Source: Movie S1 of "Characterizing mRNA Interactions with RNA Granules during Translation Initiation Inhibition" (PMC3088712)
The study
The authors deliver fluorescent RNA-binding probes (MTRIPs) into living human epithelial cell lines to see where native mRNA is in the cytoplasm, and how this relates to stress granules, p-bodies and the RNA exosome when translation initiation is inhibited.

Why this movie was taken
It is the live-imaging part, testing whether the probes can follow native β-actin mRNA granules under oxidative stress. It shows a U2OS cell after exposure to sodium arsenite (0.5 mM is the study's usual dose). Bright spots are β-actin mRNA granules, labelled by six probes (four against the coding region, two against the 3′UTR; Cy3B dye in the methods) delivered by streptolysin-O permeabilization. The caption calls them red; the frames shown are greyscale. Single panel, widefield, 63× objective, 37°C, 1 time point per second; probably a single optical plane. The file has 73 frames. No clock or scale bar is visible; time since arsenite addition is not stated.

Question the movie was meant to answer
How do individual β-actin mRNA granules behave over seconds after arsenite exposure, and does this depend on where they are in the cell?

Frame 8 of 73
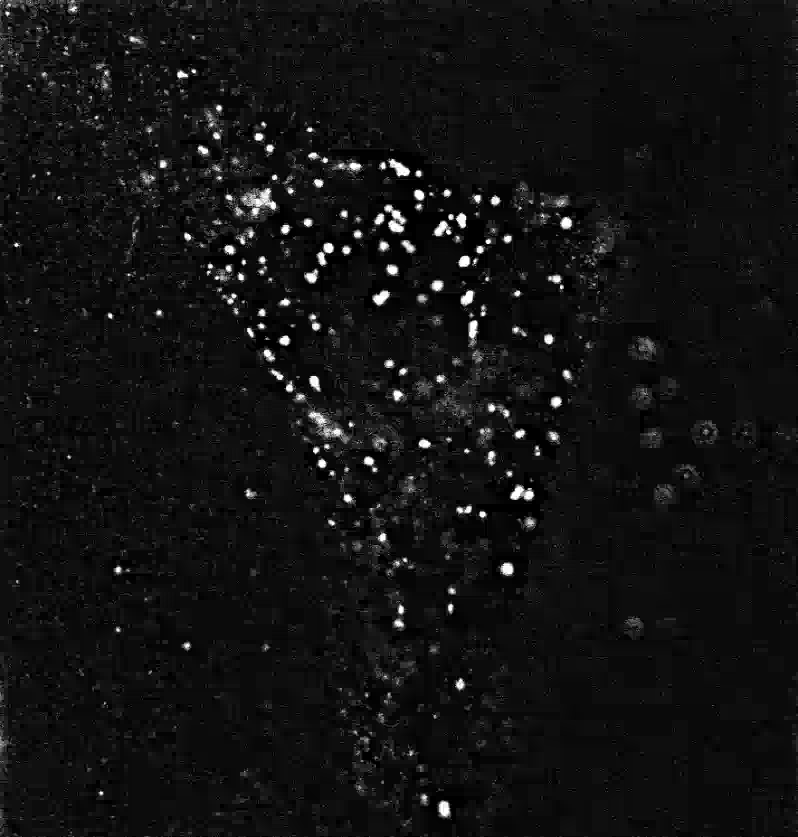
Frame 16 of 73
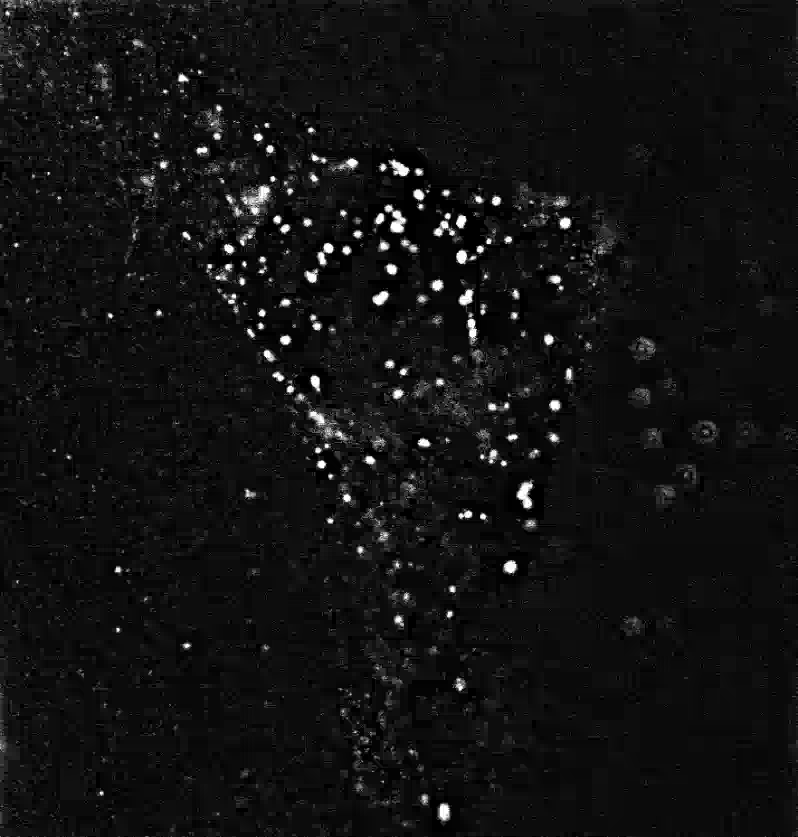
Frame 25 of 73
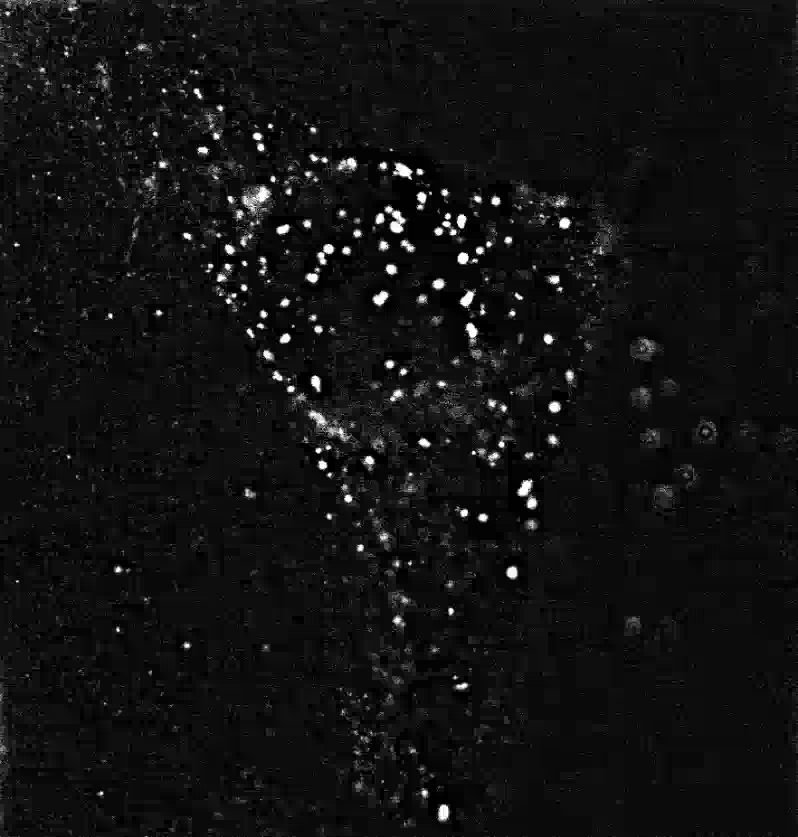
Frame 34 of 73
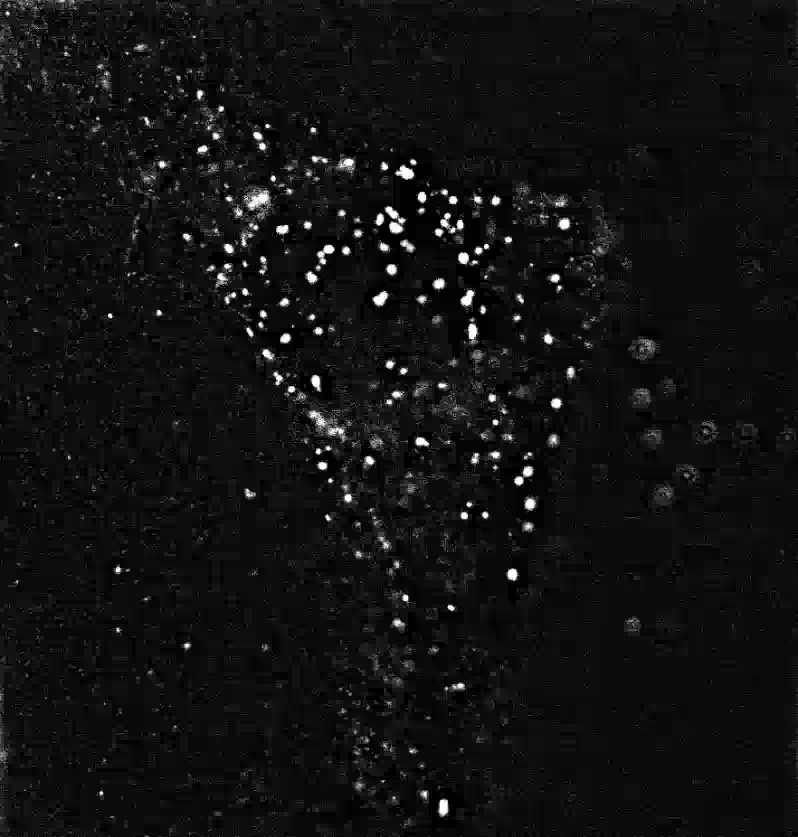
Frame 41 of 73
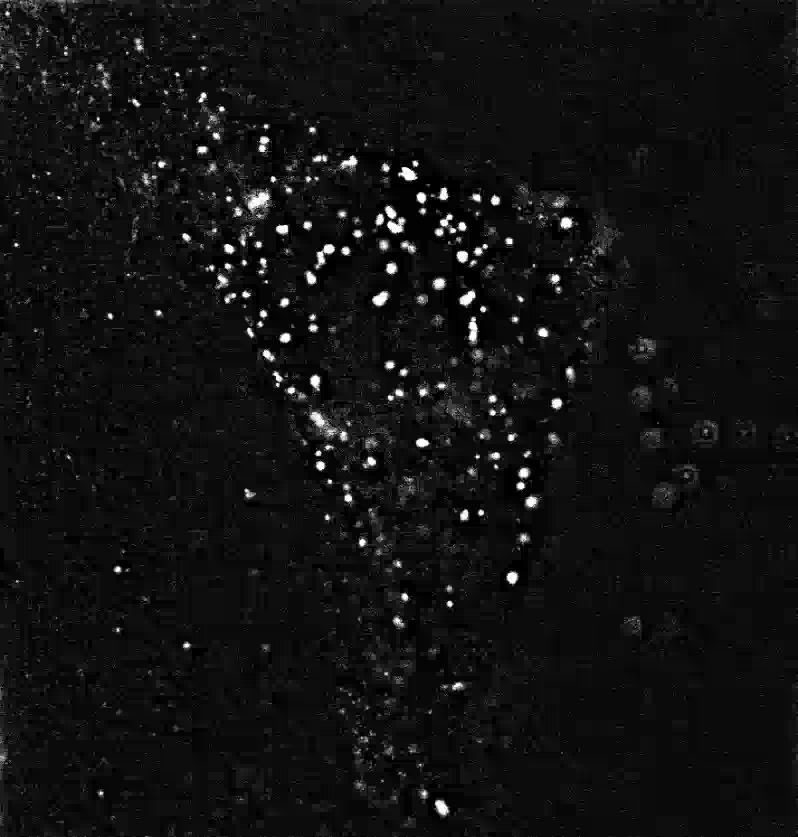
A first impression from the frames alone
Directed granule runs repeatedly end beside another, nearly stationary granule. Seen: four separately noted runs end at a resident granule. The granule leaving the hazy patch joins a large neighbour (about frames 8-18). The granule splitting from its partner joins a different one (about 26-37). The long traveller halts close to a stationary granule (13-41). The peripheral granule stops alongside its neighbour (38-52). The first two pairs stay attached to the end. Inference: beta-actin mRNA particles may be delivered to shared anchoring sites, or captured by resident mRNP assemblies, instead of stopping at random. Residents could be docked at unlabelled stress granules, or could mark filament junctions where motors stall. The field is dense and four cases are few, so chance is a serious alternative.

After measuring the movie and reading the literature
MRNA granules sometimes stop beside others; bias unproven
In one arsenite-treated cell, 5 of 9 long directed runs of β-actin mRNA granules ended within about 1 µm of another granule, but over all 43 tracked runs stopping beside another granule was no commoner than crowding predicts, so capture is not established.

The general claim fails its broadest test. I tracked every granule in this one cell and defined runs without looking at where they end. Of 43 ended runs, 7 stopped within 10 pixels (about 1 µm, inferred) of another granule, against 11.1 expected when run directions are rotated and unresolvable positions excluded. Runs start beside a neighbour at least as often as they end beside one.

The individual events are nonetheless real. One granule leaves a hazy patch, reaches a larger neighbour and stays 3.4-6.1 px from it for the last 50 s. A second splits from one partner and stops 5 px from another. The third, the long traveller, halts about 10 px away without touching, having reached and left other granules at about frames 18-20. The fourth stops 7-11 px away and later opens to 13.6 px. A fifth case, missed by the reader, ends 3.9 px from a resident. There is no drift or splicing that could create them.

Long runs are the one place where the idea survives. Of 9 bright runs of at least 20 px, 5 ended within 12 px of a bright granule, against 2.6 expected from other points on the same paths (p 0.037); with dimmer neighbours counted, 3.1 (p 0.09). Dropping one run by a stricter length limit makes all 8 ends nearer than their own mid-path (p 0.004); keeping it gives 0.064. These values are uncorrected and chosen after the fact. Four of the nine runs suggested the idea, and of the other five only one ended within 12 px. My first version of the test was biased against contact, and correcting it strengthened this subset, so I do not call the effect absent; a weak effect would usually have been missed.

What holds granules together is untested. Stopped partners show no co-motion and are no steadier than other close pairs, which gives no support to tethering. Depth, filaments and stress granules are not visible. I rate ordinary pauses in a crowded field at about 0.6, shared stopping sites at 0.3 and capture by the resident granule at 0.1.

The source paper already says of this movie that granules interact transiently, move both ways and pause, with and without arsenite; Fig 8B appears to show the same cell. The nearest other paper opened reports stochastic docking of β-actin mRNA at actin patches in axons. The same laboratory's 2011 transport paper could not be opened. An endpoint bias would be what is left as new, and one cell with nine long runs does not establish it.

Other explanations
1. Shared stopping sites (actin mesh, filament crossings, unlabelled stress granules) biasing long runs. About 0.3. For: the 5-of-9 excess, and ends nearer than own mid-path in 8 of 9 long runs; published docking of β-actin mRNA at actin patches. Against: no excess over all 43 runs; result depends on the length cut-off; no second label.
2. Capture or tethering by the resident mRNP. About 0.1. For: runs 1 and 2 stay as doublets. Against: no co-motion (step correlation -0.13, -0.28, -0.13 for runs 1, 4, 3); run 4 re-opens; run 3 never touches. Fusion by added intensity was not tested because spots saturate.
3. Projection of granules at different depths (single plane). Cannot be excluded for any pair; run 4's granule blurs at frames 48-64.
4. Drift, splicing or tracking error: rejected for the four runs, which are visible by eye beside stationary spots.

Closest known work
Nearest opened: PMC3088712 (source) for the events themselves: transient interactions, bidirectional motion, pauses, anchoring in this cell; no endpoint analysis.
PMC9804286 (opened): axonal β-actin mRNA switches from transport to stationary and "stochastically" docks at actin patches, while others pass; neurons, labelled partner, no stress.
PMC8020670 (opened): apparent mRNA-mRNA fusion events in dendrites for CamkIIa, β-actin and Psd95 probes; neurons.
PMC5563073 (opened): RNA granules dock at axon branch sites, compared with random positions; partner is a branch site.
PMC10946522 (opened): β-actin mRNP run-and-rest motion in dendrites.
PMC3770708 (opened, same laboratory): β-actin mRNA mainly bound to F-actin, shifting towards tubulin in arsenite; fixed cells.
PMC11347133, PMC10526803: search openings only, confined or stationary mRNA in or at RNA granules.
PMC3134163 (same laboratory, live β-actin mRNA transport, 2011): could not be opened and may report this.
Left as new, if it held: an endpoint bias of long runs towards other granules in non-neuronal cells. It is not established here.

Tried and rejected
Endpoint enrichment over all runs: none. My first rotation test let rotated points fall where two spots cannot be resolved, which inflated the expected contacts; corrected by excluding <4-5 px and by an in-cell and own-path control. The correction strengthened the long-run signal, so an earlier reading of no effect was too strong for long runs. Measurements favouring docking are kept: bright-stationary-neighbour median 15.7 vs 19.9 px, p 0.012, though mid-run was also 15.7; one of 36 sweep settings p 0.028; all-run median to bright neighbours p 0.033-0.092; long-run medians p 0.002-0.07 against in-cell rotation. Power: 25% planted docking found in 50% of trials (all runs) and 30% (long runs); 50% planting in 100% and 90%; few repeats, using the uncorrected null. Co-motion of pairs: none. Could not be run: other cells, no-arsenite control, 3D, second label. Automatic short runs include jitter and local flow, which may dilute a real effect.

